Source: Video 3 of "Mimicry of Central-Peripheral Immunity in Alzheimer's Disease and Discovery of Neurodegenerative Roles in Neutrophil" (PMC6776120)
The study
The authors built a microfluidic device to study how human microglia and human neutrophils affect each other in conditions modelling Alzheimer's disease, using soluble amyloid-beta (Abeta) as the stimulus. A central compartment holds microglia (SV40-immortalized human adult line); a surrounding annular compartment holds neutrophils freshly isolated from healthy donors' blood. Microchannels (10 µm wide, 5 µm high, 500 µm long) join the two.

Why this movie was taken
It is the comparison condition in which the microglia were not activated, that is, not given Abeta; other movies show Abeta-treated microglia. Red is a membrane dye (PKH26) on microglia, at the right; green is a membrane dye (PKH67) on neutrophils, at the left. The dyes mark cell identity, not activation. The grey transmitted-light image shows the parallel microchannels in the middle. A clock is printed, from 0 to 33 min in the usable frames; scale bar 20 µm. The number of microglia loaded is not stated for this movie.

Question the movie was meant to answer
What do the neutrophils do over time, in position and shape, when the microglia have not been given Abeta?

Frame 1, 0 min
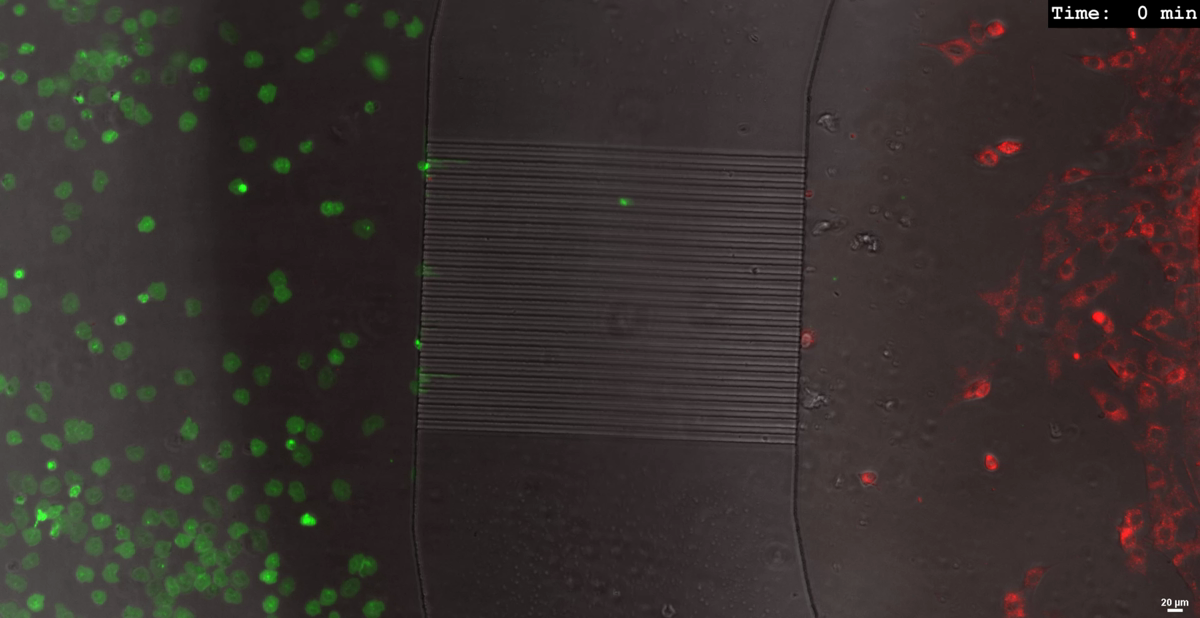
Two immune cell populations share fluid here but can meet only by crossing 500 µm microchannels: human microglia, the brain's resident macrophages, and blood neutrophils, which in life would have to leave a vessel to reach them. Stimulated microglia are known to release chemoattractants such as IL-8. Neutrophils sense these through G-protein-coupled receptors, polarise with an actin-rich front and a contractile rear, and crawl up the gradient. The 5 µm channel height means a neutrophil must deform to enter. Without Abeta, this run asks how much neutrophils move or change shape near microglia that lack that stimulus.

At the start, most PKH67-labelled neutrophils have rounded or slightly lobed outlines with no common front-rear axis, as expected of cells not following a strong directional cue. Their footprints are a little over 20 µm across, about twice a suspended neutrophil, so many have probably flattened onto the floor without polarising. They are densest away from the channels, where some touch or overlap, which probably reflects loading. A few sit at the channel mouths, a thin labelled strand already reaches about 50 µm into one channel, and one compact labelled cell or fragment lies partway along another; one frame cannot show whether these crawled in or were carried by flow during loading. The PKH26-labelled microglia are mostly spread, some with tapering processes, deep in their compartment, while a few rounder ones lie nearer the channels. Their shape alone does not establish quiescence, and handling or culture may have partly stimulated either population.

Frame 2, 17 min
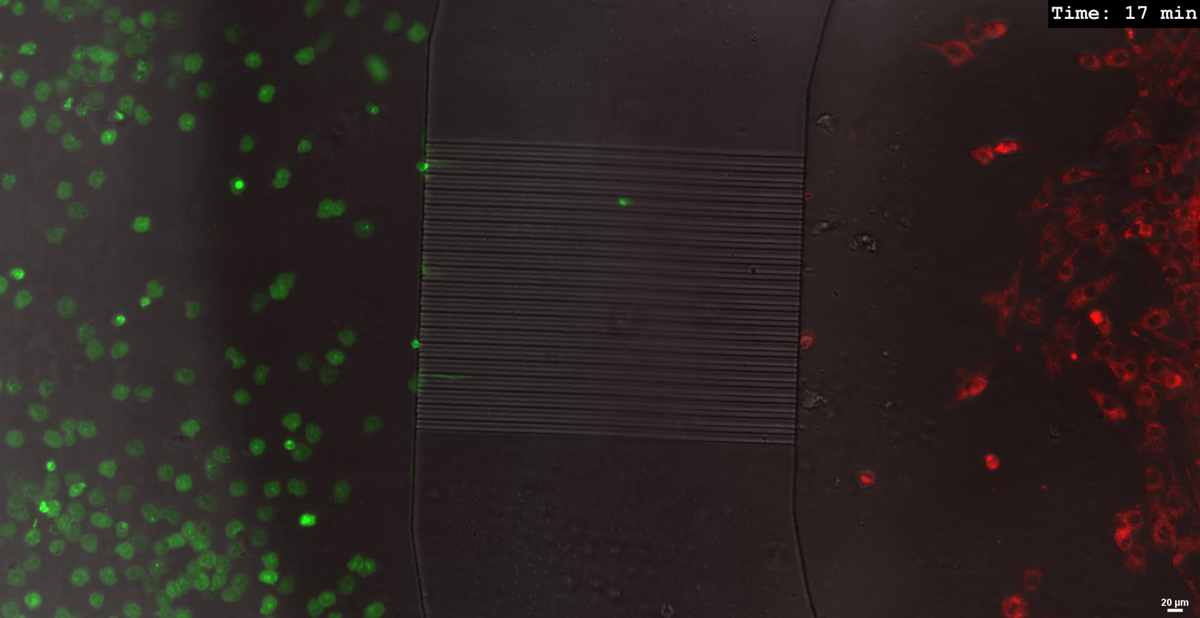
Over 17 minutes the neutrophils stay essentially where they were, showing no coordinated movement toward the microglia. In similar microchannels, healthy human neutrophils following a chemoattractant average about 18 µm per minute (PMC2912851), which would carry a cell some 300 µm in this time. Here the typical cell shifts by about 4 µm, nine in ten by less than about 10 µm, with no shared advance toward the channels. That fits receptor signalling too weak or too even to stabilise an actin-rich front and a contractile rear, though poor motility after isolation could also keep them still. Not every cell is inert: one neutrophil near the channels changes from a disc to a deeply notched shape, and a touching pair in the dense group parts, so some cells can still remodel their cortex without going anywhere.

The compact body inside the channel has not advanced, so it was more likely left there during loading than actively migrating. The bodies at the mouths have not passed through either. The thin strand is the exception: its tip goes from about 50 to 70 µm inside its channel, roughly 1 µm per minute, which could be a slow protrusion, a deformed cell or fragment creeping in, or membrane drawn out by weak flow. The microglia keep their spread shapes and processes. Any chemokine they release at baseline was not measured, and evidently was not enough to recruit neutrophils so far.

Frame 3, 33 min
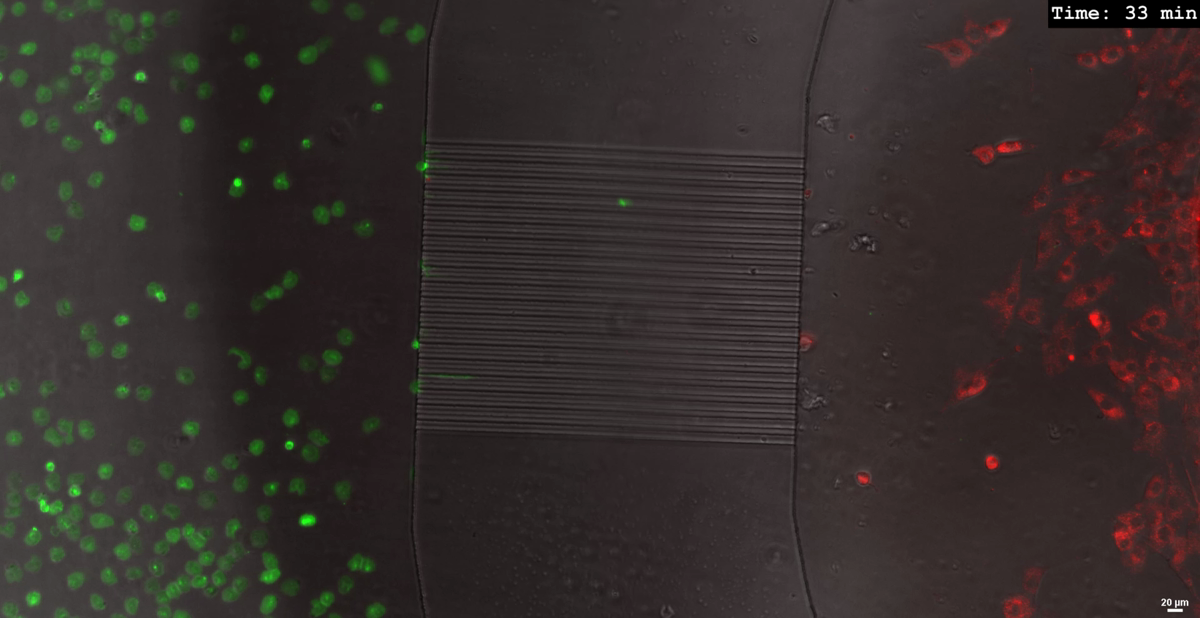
Through 33 minutes, the neutrophils still do not migrate toward the microglia, but they are drawing in. Typical positions change by only 2 to 3 µm in these 16 minutes, while most cells' footprints become smaller and brighter per unit area, now roughly 15 to 25% below their starting area. Concentration of the PKH67 signal as the outline shrinks fits spread cells retracting and rounding up, rather than dye simply fading; this is the opposite of the stretched, polarised shape of a crawling neutrophil. Loss of adhesion, fading activation left from handling, cell deterioration or shrinkage from evaporating medium could each cause it, and a small focus change could add to it.

A few cells are livelier: two touching pairs near the channels have moved slightly apart, and the notched neighbour is now a thin crescent nearly 40 µm long. It has moved about 10 µm, the largest of these changes, and the moves share no direction. Local actin activity could reshape or nudge a cell without a gradient to sustain polarity, although passive jostling is also possible.

The compact body inside the channel is still fixed. The strand in the other channel creeps only a few micrometres further, to about 75 µm, so its advance has slowed sharply; a recruited neutrophil would travel far faster. The microglia keep their spread shapes. Without Abeta, any baseline signal did not recruit neutrophils within half an hour; slower recruitment, or a general defect in these neutrophils' motility, cannot be excluded from this movie alone.

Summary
Neutrophils move directionally when chemoattractant receptors organise an actin-rich front and a contractile rear. Here they could reach the microglia only by deforming into 5 µm-high channels. At 0 min, most PKH67-labelled neutrophils were rounded in outline but broad, a little over 20 µm across, without a shared axis. The PKH26-labelled microglia were mostly spread, with some tapering processes. By 17 min, the typical neutrophil had shifted about 4 µm with no common advance, though one cell near the channels had become notched and a touching pair had parted. By 33 min, most neutrophils had smaller, brighter footprints, roughly 15 to 25% below their starting area, as if retracting. Two more pairs had moved slightly apart and the notched cell had become a thin crescent, but these changes shared no direction. The compact body inside one channel stayed in place throughout, so it was probably left there during loading. A thin strand in another channel crept from about 50 to 70 µm deep by 17 min, then only a few micrometres more. The microglia kept their general shapes and arrangement. The lack of migration fits the absence of an effective recruiting gradient, although chemokines were not measured and impaired motility could look similar.

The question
Near microglia not given Abeta, the neutrophils largely stayed in place for 33 minutes and became more compact instead of elongating. They neither gathered at the channels nor visibly crossed to the microglia. The 0, 17 and 33 min frames together show this; the parted pairs, the crescent-shaped cell and the slowly creeping strand are the main exceptions. The movie clearly answers the descriptive question for this field and period. It answers only partly why. In the companion movies with Abeta-treated microglia, neutrophils travel along channels of the same kind and accumulate among the microglia within about an hour, so the channels are passable. But the neutrophils there are compact from the start, about 11 to 14 µm wide, and some are already in the channels when the clock starts, so the populations or timing may differ too. Without a microglia-free control or a known chemoattractant given to this batch, these frames cannot show that missing microglial activation caused the stillness. Widely spaced frames could also miss brief excursions or exchanges between similar cells.

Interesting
First, the neutrophils begin about twice as wide as the roughly 10 µm expected of suspended cells and then shrink while the membrane dye brightens. They may have adhered and spread without polarising, then let go, so "rounded" need not mean unstimulated. The trend continues in the file's two later frames, at 50 and 66 min, outside the period described here. Confidence is moderate for the shrinkage and low for its cause: retraction, osmotic shrinkage, deterioration and some focus change remain possible. Confocal height and volume measurements, integrin and F-actin staining, and a viability dye would separate them.

Second, pair separation and the crescent-shaped cell develop across both intervals. They could mark undirected motility, perhaps from handling or weak baseline signals. The changes are fairly clear, their cause uncertain. Faster, longer imaging with and without microglia, plus actin inhibition, would separate crawling from jostling.

Third, the strand in the channel advances about 20 µm in 33 minutes, mostly in the first half, far slower than the roughly 18 µm per minute of chemotaxing human neutrophils in microchannels (PMC2912851). In the two later frames its label draws away from the mouth and gathers at the inner end, which suits a deformed cell or fragment slowly pulled or pushed in better than a fixed smear of dye. Confidence is low. High-resolution imaging with F-actin and a second membrane marker, and a flow-only control, could distinguish these.

